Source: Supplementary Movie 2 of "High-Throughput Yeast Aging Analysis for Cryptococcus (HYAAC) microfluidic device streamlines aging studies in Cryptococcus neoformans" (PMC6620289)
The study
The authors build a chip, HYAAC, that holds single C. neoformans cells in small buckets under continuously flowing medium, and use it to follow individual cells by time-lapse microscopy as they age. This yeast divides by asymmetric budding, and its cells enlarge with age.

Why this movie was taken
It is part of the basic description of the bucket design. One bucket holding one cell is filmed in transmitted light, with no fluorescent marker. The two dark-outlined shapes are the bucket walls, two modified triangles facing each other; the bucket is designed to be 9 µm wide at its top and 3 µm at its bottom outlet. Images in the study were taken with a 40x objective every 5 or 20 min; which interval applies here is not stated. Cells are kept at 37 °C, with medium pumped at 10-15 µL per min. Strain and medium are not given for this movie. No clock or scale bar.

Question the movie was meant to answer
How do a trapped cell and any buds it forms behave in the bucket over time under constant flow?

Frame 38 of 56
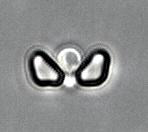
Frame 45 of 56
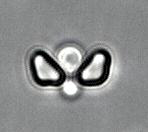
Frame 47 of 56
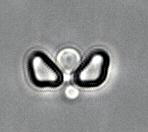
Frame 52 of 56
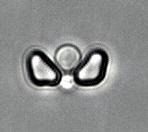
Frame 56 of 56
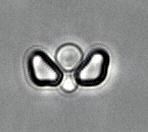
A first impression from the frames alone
The mother starts a new bud while the previous daughter is still held outside the outlet. Seen: at frame 46 the ninth daughter lies downstream with an apparent gap between her and the mother's tip. At frame 47 a small body appears against that tip, joined by a pale bridge at frames 48-49, and the daughter persists beside it. In earlier cycles the daughter was gone before new growth appeared. Inference: bud initiation does not need the daughter to leave physically, and the same or a nearby site is reused while she is still tethered or adherent. The fifth daughter left early (gone by frame 22), yet new growth still came at frame 24, which also suggests the budding clock is independent of release. A bud growing back from the daughter is less likely because the body adjoins the mother.

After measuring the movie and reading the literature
New bud starts before old daughter drifts away
In one of nine division cycles of one trapped Cryptococcus mother, a new bud appeared at her outlet-facing tip while the previous daughter still sat just outside, an order of events already known in related situations.

What cannot be tested comes first. Whether budding is timed independently of daughter release needs many mothers or altered flow, and whether the daughter was tethered needs 3D imaging or a septum marker. Neither exists here. The within-movie timing support also failed: emergence looks steadier than departure (SD 0.92 versus 1.96 frames), but without the event in question departure SD drops to 1.11 against 0.95, and one alternative scoring makes the two intervals tend to move together (rho 0.63, p=0.09, n=8).

What is seen holds in 1 of 9 transitions, in one cell. After alignment to the bucket walls, the ninth daughter drifts downstream until frame 46, then stays put, shifting about two pixels sideways at 47. At 47 a bright body appears at the mother's tapered tip. Its area grows from 55 to 120 pixels by frame 50 and it becomes the tenth bud, filling the outlet. The bright bridge is on the mother's side and the dim gap on the daughter's side. Two separate bright bodies are detected only at 47-49; a faint ring remains at 50 and is gone at 51. Wall focus is stable, so a stage jump does not explain the body. Both cells do shift in height, and the daughter's apparent width and brightness change between 46 and 47, so her identity there rests on position.

In the other eight transitions, six show an empty outlet first. In two the order falls within one frame interval and is unresolved.

So in this event a new bud did not need the daughter to leave. Re-use of the same pole is likely but unproven: Supplementary Movie 1 shows that flow can roll a projection round to the outlet. The tenth bud stays to the end of the movie, so the following cycle was not regular; the cause is unknown.

The paper describes buds being caught and washed away; nothing found in its text, three figures or the supplements examined treats this order. The nearest known result is C. neoformans on fluconazole, where a new bud emerges from the mother with the first daughter undetached (PMC5471349). S. cerevisiae in flow traps shows new buds before daughters are removed, and repeated budding from one location is described for C. neoformans. What is left is one brief instance with no drug mentioned. Scoring overlap over many buckets at 5 min intervals would show how common it is. Low interest.

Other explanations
(1) Body is a bud growing back from daughter 9: against, bright bridge is on the mother side, dim gap on the daughter side, and the body remains after the daughter goes; 3%. (2) Stray cell in the gap or docked downstream: cells pass nearby (frames 33, 40), and the downstream cell's ring width and brightness change between 46 and 47; but she keeps her position and the body grows from the tip; 3%. (3) Height change reveals an old neck: both cells shift in height, but walls are stable and the body more than doubles in area in 4 frames; 2%. (4) Daughter 9 fully separate and only lodged in the wake: not excluded, about 50%; the order of events stands but tethering does not. (5) The bud formed elsewhere or earlier and was turned into the outlet: supported in principle by Movie 1 rolling and by the bare outlet at 28-30 and 34-36; about 15% here; still a bud before departure, but it would remove site re-use.

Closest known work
Nearest: PMC5471349 (opened in passages): C. neoformans on fluconazole; time-lapse shows a new bud emerging from the mother with no detachment of the first daughter, ring constricted and septum formed. Same species and order; differs in being a drug-induced lasting failure of separation. PMC8973578 (opened in passages): diploid S. cerevisiae in flow traps; 'newborn buds (2nd buds) appeared before the removal of daughters'. Same order and device type, other species. PMC7957021 (opened): C. neoformans preferentially and repeatedly buds from the same location, with a pointed pole before budding; words the next budding as coming when the daughter is released. PMC1274246 (opened in passages): S. cerevisiae with two unseparated daughters under guanylic nucleotide limitation and on entering quiescence. LEFT AS NEW: one brief instance in a C. neoformans mother with no drug mentioned (medium and strain are not stated).

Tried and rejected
Duplicate and splice check: none. Wall-focus change as cause: rejected. Granddaughter and stray-cell readings: rejected on profiles and growth, with the 46-47 width change noted. Timing independence: went against the wider claim once the last daughter was left out, and depends on onset scoring. Automated stray-cell search found nothing although dark-rimmed cells are visible at the border in frames 33 and 40; the border was masked, so this null is not used. Mother-size fit too noisy (radius 10.0-11.25 px), not used. Ring widths at 44 (31 px) are contaminated by the walls and not used. The fifth daughter did leave early (outgrowth 19, last seen 21, next 24), but one early departure does not establish independence.

